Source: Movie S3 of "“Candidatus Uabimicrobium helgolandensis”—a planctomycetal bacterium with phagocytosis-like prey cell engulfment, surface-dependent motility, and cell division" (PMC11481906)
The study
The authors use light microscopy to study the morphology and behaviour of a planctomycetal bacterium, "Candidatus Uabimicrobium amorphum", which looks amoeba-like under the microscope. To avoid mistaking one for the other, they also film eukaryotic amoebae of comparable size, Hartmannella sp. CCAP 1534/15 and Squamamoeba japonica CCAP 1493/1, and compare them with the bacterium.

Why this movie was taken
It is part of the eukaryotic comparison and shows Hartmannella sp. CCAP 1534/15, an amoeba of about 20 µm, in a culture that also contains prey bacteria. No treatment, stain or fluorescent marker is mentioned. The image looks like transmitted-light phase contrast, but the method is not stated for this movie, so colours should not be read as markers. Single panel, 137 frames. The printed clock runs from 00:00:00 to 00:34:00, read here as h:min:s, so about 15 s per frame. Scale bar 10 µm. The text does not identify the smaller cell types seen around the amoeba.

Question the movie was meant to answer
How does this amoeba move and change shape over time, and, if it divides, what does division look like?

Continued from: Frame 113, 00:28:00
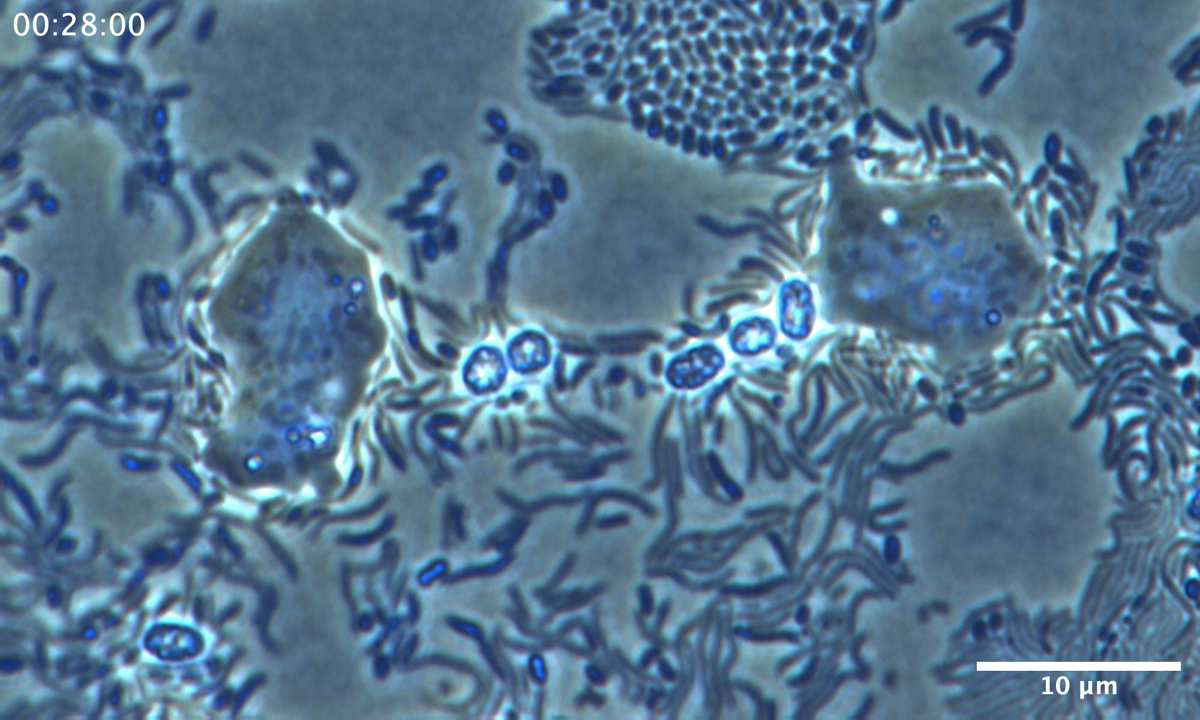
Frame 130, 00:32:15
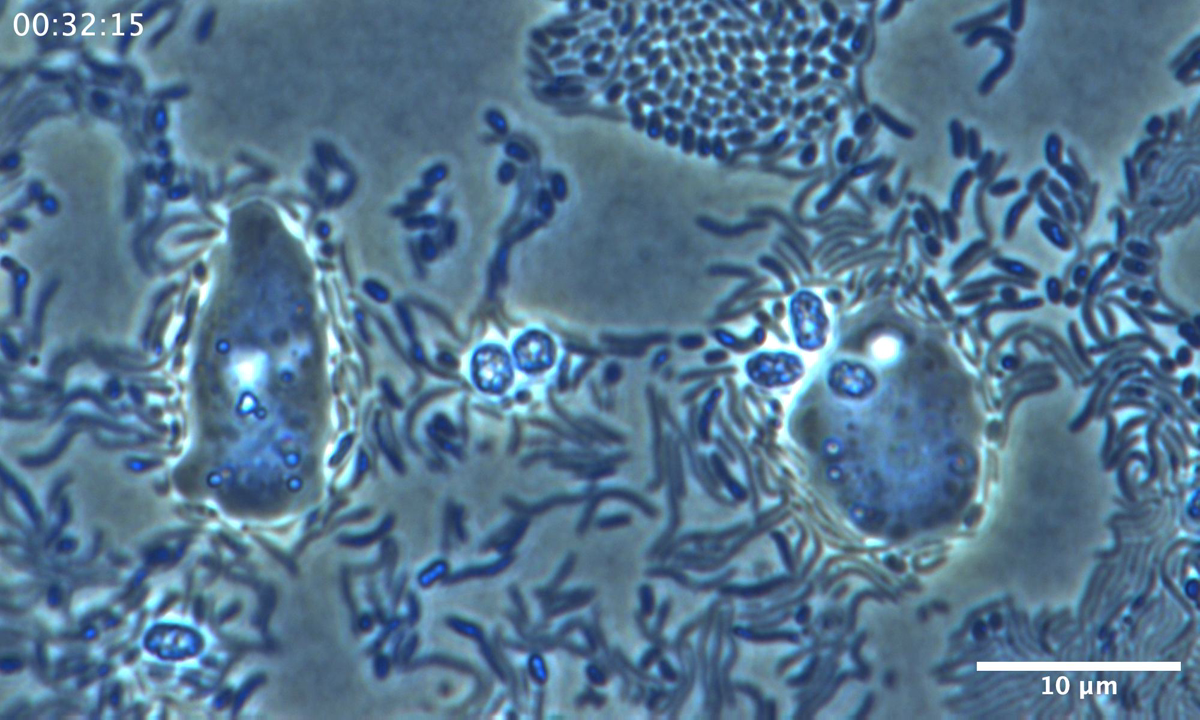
The daughter by the rod colony reverses direction and partly covers or encloses one of the unidentified ovoid cells, but engulfment is not shown. From 28:15 it sends a broad lobe basally, then its body sweeps in behind the ovoids, leaving the colony's edge. At 30:00 the middle ovoid still sits in a marginal notch; by 30:15 it lies within the amoeba's outline and by 30:45 is about 4 µm from its earlier position, while its neighbours barely move. It loses its bright halo and then shifts with the cell. An open or closing phagocytic pocket would explain this, but so would the thin cell sliding over it, as another ovoid's brief overlap with this cell's margin near 26:30 showed. No membrane closure is visible, and by 32:15 the ovoid lies close under the margin rather than deeper inside, unlike the usual course of a sealed food vacuole. Prey status therefore remains open.

Nearby, the bright vesicle, faint at 29:30, grows to nearly 1.5 µm, consistent with contractile-vacuole filling.

The sister bends, draws its basal end into a brief tail, then lengthens to about 16 by 7 µm behind a clear apical front. Its several lobes have given way to one axis, resembling the slug-like locomotion known in Hartmannella.

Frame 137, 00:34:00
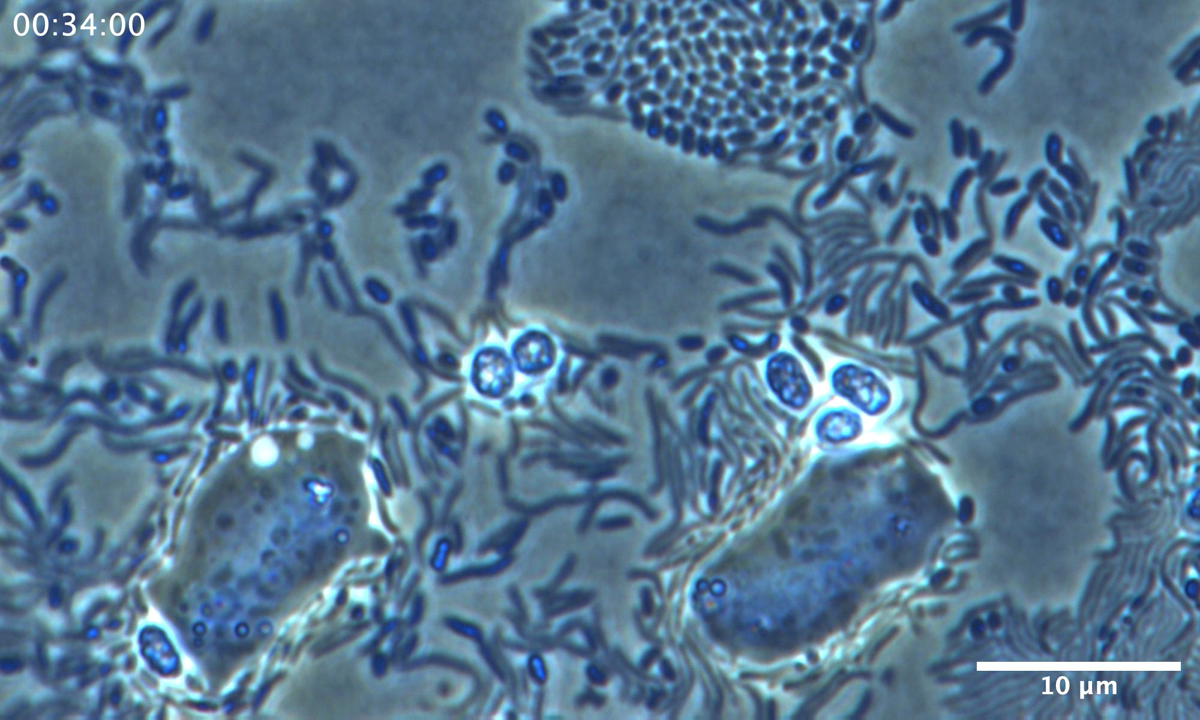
Both daughters reverse or turn again, and the daughter by the rod colony releases the ovoid that had lain within its outline. The ovoid touches the margin at 32:30, and by 32:45 it has moved about 2.5 µm and sits with its two neighbours outside; it regains its bright halo at once. It was probably overlapped, or held briefly in a pocket that never sealed, so its prey status is unproven. Expulsion of a swallowed cell is less likely but not excluded. This daughter's bright vesicle persists to 33:15 and is gone by 33:30, consistent with contractile-vacuole discharge. The cell then retracts an apical corner and elongates obliquely to about 14 by 7.5 µm.

The sister's clear apical front shrinks to a pointed tail by 33:00 and is absorbed by 33:15, while competing basal corners widen the cell before one wins. Rear contraction probably drives cytoplasm there, carrying droplets toward the lone ovoid, which now indents the margin but stays outside. The vesicle, rounder and beside a smaller one, ends at the new rear. Polarity is therefore readily reversible, and both division products remain motile.

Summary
This Hartmannella amoeba moves by redirecting cytoplasm into clear, granule-free lobes, probably through actin assembly, local cortical weakening and myosin contraction elsewhere. Until about 05:45 it swaps lobes repeatedly with little net travel, then rounds up and largely pauses. The nucleus shows a distinct grey core, probably its nucleolus, until 02:45; the core fades by 03:30. A bright vesicle meets the membrane by 07:15, is gone by 07:30, refills and vanishes again between 16:45 and 17:00, as expected of a contractile vacuole expelling water. Between 16:30 and 17:15 the pale nuclear region stretches into a bar over 6 µm long, probably anaphase, and the body then elongates along the same axis. Opposing furrows appear at 19:15, and no bridge is visible by 20:30, leaving two similarly sized daughters. Both resume lobe formation almost at once. One makes a necked knob and reabsorbs it by 24:45. From about 25:00 whole-cell travel becomes clearer, with reversals and turns, and by 34:00 the daughters' centres lie about 27 µm apart, compared with roughly 10 µm just after division. No lasting engulfment is shown.

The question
The movie answers both parts clearly at the level of the whole cell. Shape changes within 15–30 s: lobes advance, stall and retract (00:00–05:45), and polarity reverses readily (28:00–34:00). Division is a binary split: nuclear elongation (16:45–17:30), body elongation (18:30), furrows across the nuclear axis (19:15–19:30), a short thin bridge (20:00–20:15) and two separate cells (20:30–20:45). Their continued independence to 34:00 confirms separation. In the planctomycete's division movie, by contrast, the halves draw apart for many minutes and stay joined by a long thread before parting; here furrowing takes about 90 s and no thread is seen. The mechanism is only partly answered, because chromosomes, spindle, daughter nuclei and actomyosin are unresolved, and this is one division. The knob at 22:30–23:45 shows that a narrow waist alone does not mean division.

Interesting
1. The nuclear core fades at about 03:00–03:30, before the amoeba rounds up, and travel then largely stops for about 11 minutes before the nucleus elongates. Entry into mitosis may dissolve the nucleolus first, then suppress lobe formation and raise cortical tension. I am moderately sure of the sequence, though focus could contribute to the core's loss, and less sure of the cause. Filming many divisions with DNA, nucleolar and F-actin markers, and comparing pauses in non-dividing cells, would test it.

2. The vacuole-like vesicles empty and refill around division, about nine and a half minutes apart before it; similar losses, each within one 15-s step, occur in the daughters by 27:30 and 33:30. A contractile vacuole is likely, but how the daughters acquire one is unclear: inheritance or new assembly. Altered osmolarity should change the rhythm, and a vacuolar proton-pump marker could trace inheritance.

3. The granular ovoids follow the amoeba's margins, yet one that lay within the outline from 30:15 to about 32:30 came out again, and another overlapped the margin briefly near 26:30. They may adhere but resist phagocytosis, or merely be dragged and overlapped. I am fairly sure contact moves them, unsure about adhesion or resistance. Identifying them, adding inert beads of equal size and imaging a membrane dye in three dimensions would separate these possibilities.

